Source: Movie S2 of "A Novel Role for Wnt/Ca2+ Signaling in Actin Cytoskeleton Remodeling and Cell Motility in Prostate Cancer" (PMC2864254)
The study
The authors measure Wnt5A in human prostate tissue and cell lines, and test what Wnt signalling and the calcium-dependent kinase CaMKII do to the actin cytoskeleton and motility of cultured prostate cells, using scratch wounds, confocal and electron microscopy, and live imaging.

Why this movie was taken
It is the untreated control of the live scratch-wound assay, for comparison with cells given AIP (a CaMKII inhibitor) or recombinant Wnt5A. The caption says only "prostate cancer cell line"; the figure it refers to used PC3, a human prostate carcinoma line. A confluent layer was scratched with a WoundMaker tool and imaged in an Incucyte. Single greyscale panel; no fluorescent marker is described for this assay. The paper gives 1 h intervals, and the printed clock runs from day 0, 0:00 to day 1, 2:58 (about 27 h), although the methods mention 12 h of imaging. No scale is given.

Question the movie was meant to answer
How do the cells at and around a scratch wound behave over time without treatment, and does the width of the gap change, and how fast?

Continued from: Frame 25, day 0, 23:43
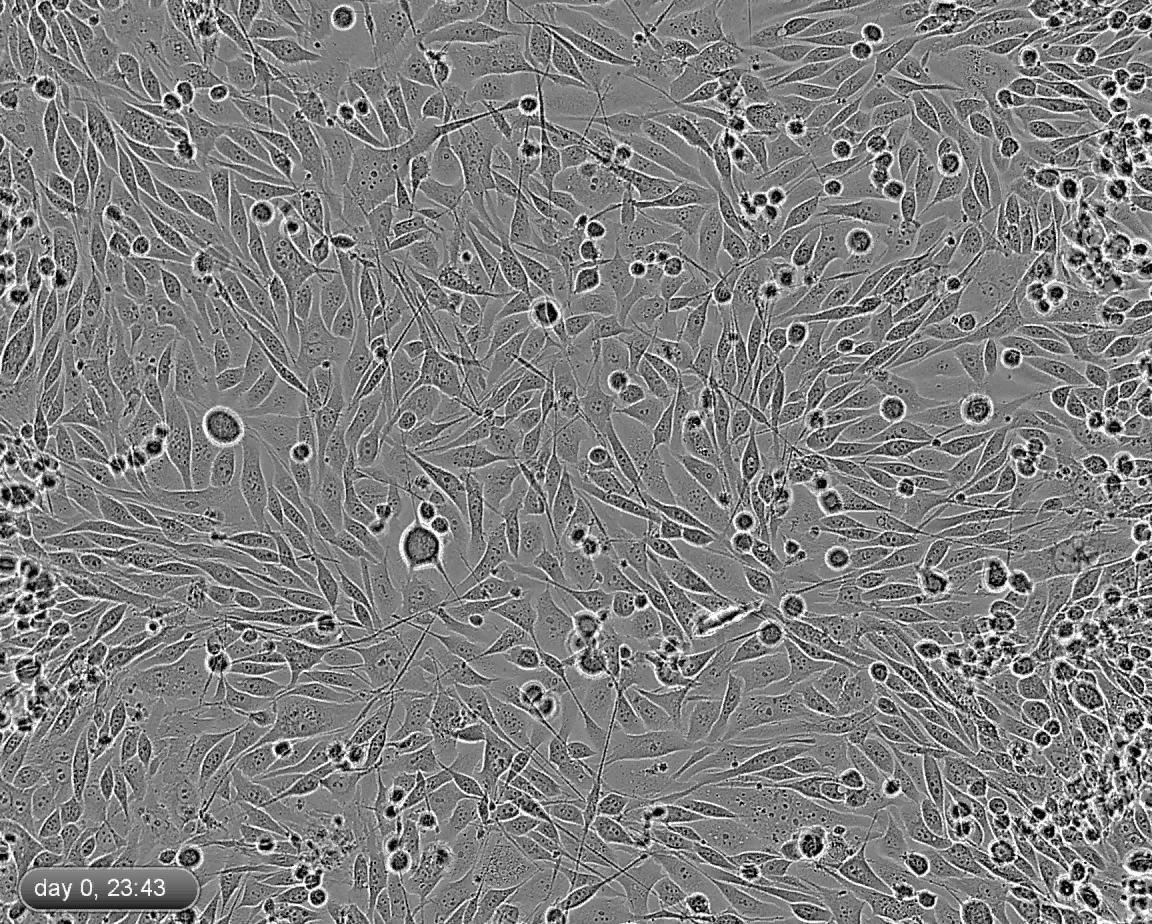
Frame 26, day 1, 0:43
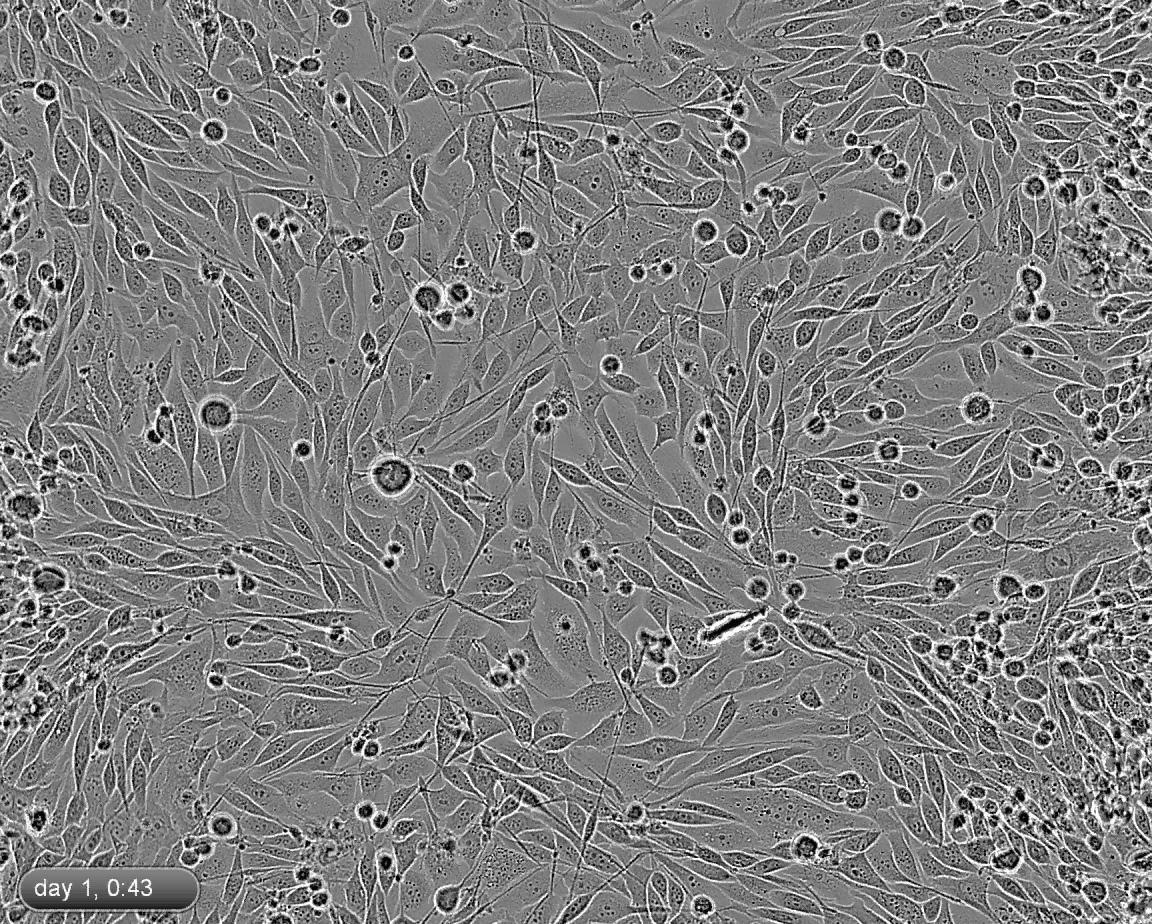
The cells are re-covering ground that the giants' rounding had exposed. In the lower old wound, the two touching cells are gone, and a very broad, flat cell with a prominent nucleus lies near their place. It carries a dark body like the one the giant carried before it rounded, so it is either a daughter that rebuilt its adhesions within the hour or the giant itself, respread after incomplete division. Another newly flat cell just below could be its sister, which would favour division.

The tethered cell has probably finished rounding: its tapering processes are gone and a large sphere sits about one to two diameters away, as if cortical tension pulled it toward its last attachments. The giant behind the former left front stays undivided, while slender neighbours crowd the space around it.

The central sphere has left its place. Small round cells lie farther down and another rounded cluster to the left, so division and displacement cannot be separated. Behind the former right front, an ordinary sphere becomes a pair, two cells newly round up toward the old wound, and the far-right sphere stays single, favouring prolonged arrest.

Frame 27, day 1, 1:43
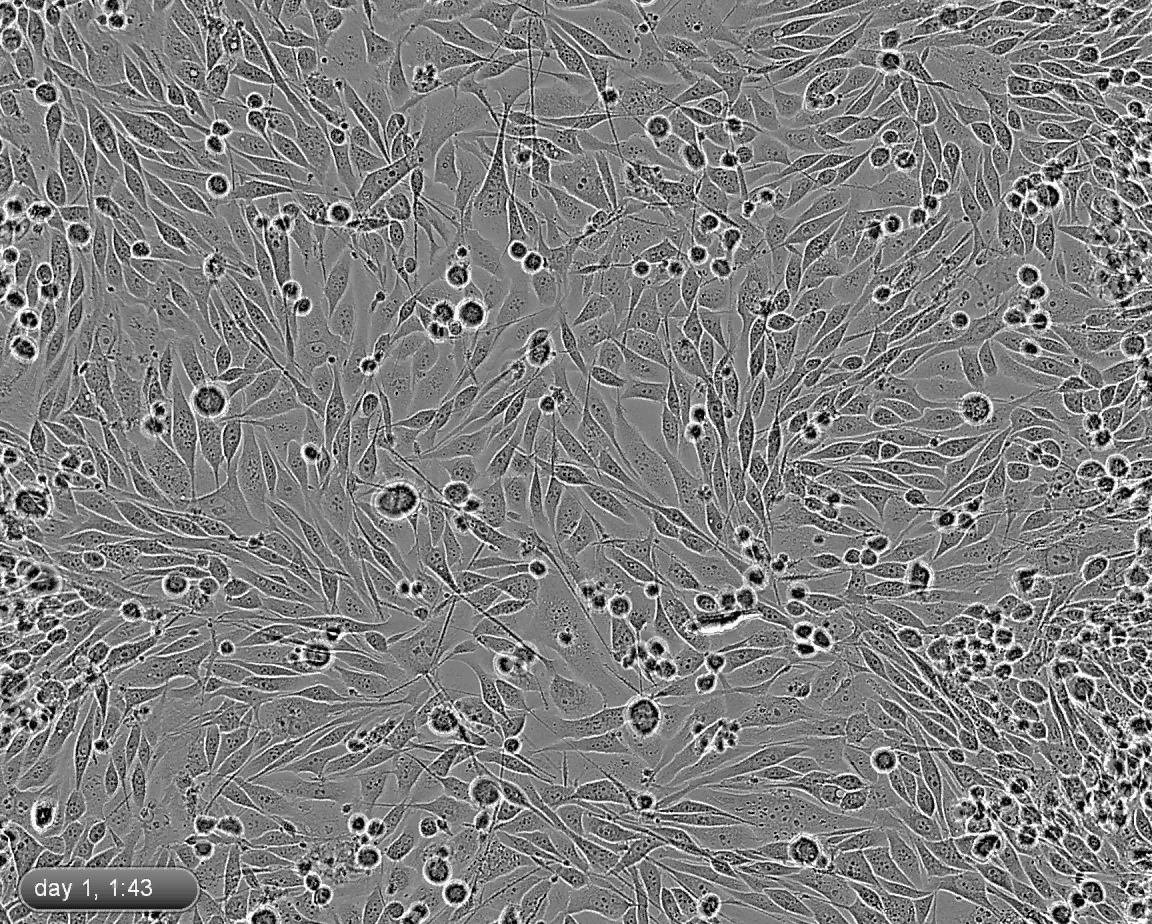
The joined cells are still dividing, while some of the largest cells remain stuck or start to fail. Toward the old wound behind the former right front, two large neighbouring spheres, probably the cells that had just rounded up, become four smaller ones arranged as two pairs. That fits mitotic rounding and division within about two hours. Nearby, another sphere is replaced by two apposed cells already flattening among their aligned neighbours, and a central one becomes a round pair.

The far-right sphere turns coarsely granular with a scalloped outline, so its prolonged arrest may be ending in death. The former tethered giant becomes oval without a clear furrow, which could be anaphase elongation or early blebbing, and the giant behind the former left front stays undivided. New granular clusters at the top and in the lower old wound probably mark dying cells.

The broad, probable daughter stays spread, but just below it another large cell newly rounds. Cover therefore remains patchy, without a new wound margin.

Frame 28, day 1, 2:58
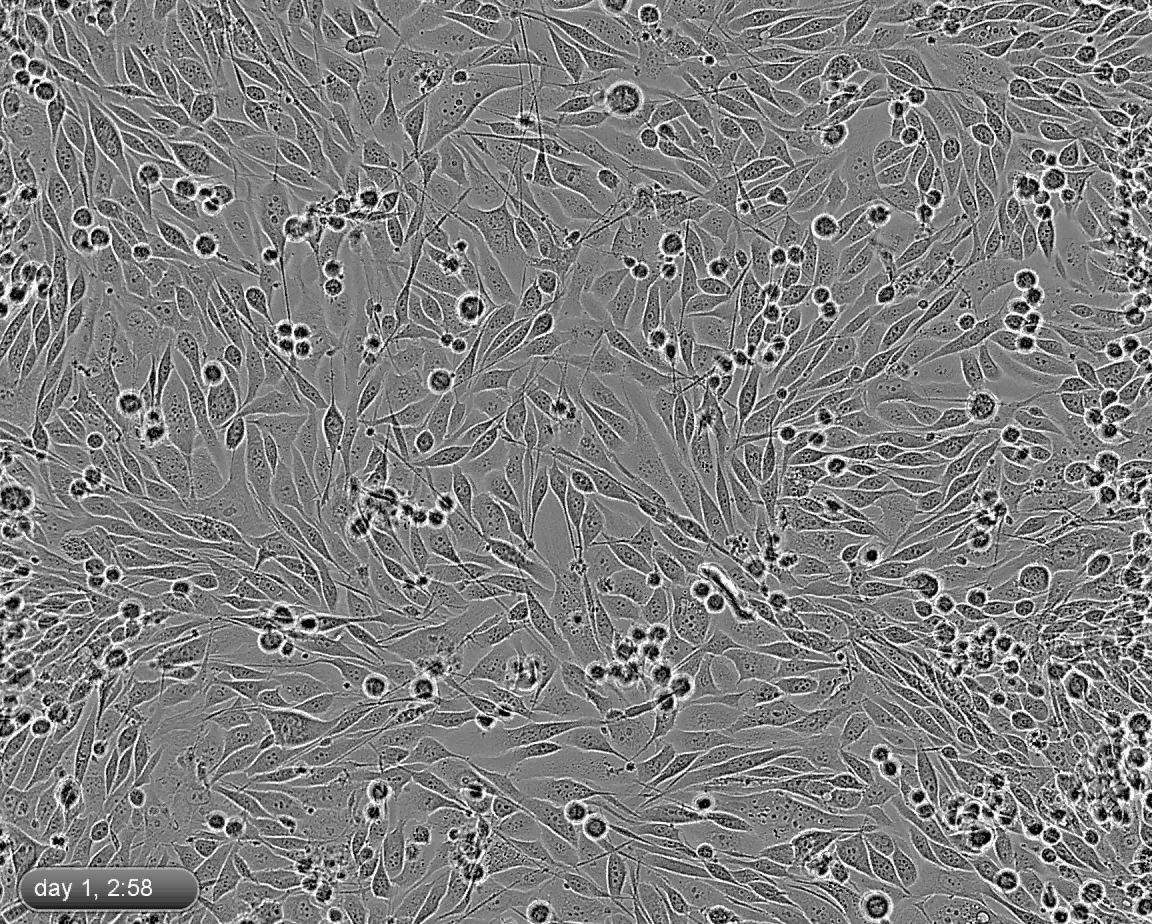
The joined cells end as they have been for hours: dividing, dying and repacking over a wound that no longer has margins. At the lower right, a large smooth sphere becomes two touching smaller cells among aligned spindles, a clear division. Nearby, a tight group of round cells gives way to flat ones, probably respreading within this 75 min. Over the field, bright rounded cells are now about twice as frequent as at the start, so turnover has risen as space has run out.

The largest cells fare less well. The oval former tethered giant is gone, with a granular cluster and a string of small round bodies near its place. Early blebbing and death now look likelier than anaphase, though neighbours may contribute. The giant behind the former left front has also gone; an oval spread cell and a smaller sphere near its site do not settle its fate. The large sphere below the broad, probable daughter is gone too, beside a growing cluster of round cells. The far-right sphere remains granular and undivided, while another very large cell rounds in the upper bridge.

This untreated baseline therefore closed by about 12.7 h, through crawling, spreading, stranded cells and some division, so later frames report turnover rather than migration rate.

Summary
These prostate carcinoma cells, probably PC3, close a scratch by crawling and spreading as weakly coupled individuals. Such movement generally uses actin-driven lamellipodia, adhesion and myosin contraction, none of it labelled here. At 0:00 the gap averages a little under half the field width, with attached cells stranded inside. It has lost about a sixth of its width by 2:43 and about half of the remainder by 5:43, as leaders run ahead and the margins absorb stranded cells. By 8:43 the lower part is loosely bridged; the upper part nearly closes by 10:43, and the central pocket is joined by 12:43. Spheres are replaced by pairs of smaller cells from the first hours onward, so division probably adds cells throughout, although rounding briefly reopened a bridge near 11:43. By 17:43 slender cells pack over the old wound. Thereafter the cells turn over by division and probable death, and bright rounded cells about double in number by the end. At 22:43 a giant cell rounds up and exposes ground; by day 1, 2:58 cover is dense but still patchy, without margins.

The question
Answered for this field. Untreated cells at the margins spread, send out leaders and move inward unevenly, while stranded cells link the two sides. Mean gap width falls to half by about 5 h, to under a fifth by 8:43 and to a few per cent by 12:43, with almost no bare ground at 13:43. That averages nearly 8% of the starting width per hour: about 5–7% at first, about 14% between 2:43 and 5:43, then 8–9% and finally 4–5%. The peak partly reflects absorption of stranded cells. It is not a pure migration speed: there is no scale, the scratch was incomplete, and cell spreading and division contribute. "Closed" means a loose network, not a sealed sheet. In the companion AIP movie roughly 70% of the starting bare ground is still open at 13:43, which fits CaMKII helping closure, but one field of each cannot establish it, and Wnt5A is not tested here.

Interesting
1. Mitotic rounding can undo closure. A bridging cell rounded at 11:43, became a pair by 12:43, and its site was covered by 13:43. Locally I am fairly confident; its overall effect is unknown. Nuclear tracking with and without a cell-cycle blocker could measure it.

2. Very large cells hold fragile cover and have mixed fates. One exposed ground at 22:43, was two touching cells at 23:43 and a broad flat cell, or two, by day 1, 0:43; another blebbed and shrank, a third apparently lysed, and some spheres stayed single for hours. They may be polyploid cells with unreliable mitosis, but polyploidy is a guess; confidence in the mixed fates is moderate. Histone-labelled imaging, DNA-content measurement and a death dye would test this.

3. Polarity aligned poorly with the free space inside the gap: at 8:43 about half of the oriented outlines there lay along the wound and a fifth across it, while cells behind the right margin tended to lie across it. Weak cell–cell coupling could explain this: PC3 cells lack α-catenin and on flat substrates pass each other without stable contacts (PMC3554680). Substrate grooves left by the scratch could too. I am confident in the behaviour, not its cause. Restoring α-catenin (if these are PC3) and comparing scratches with removable barriers could separate these.

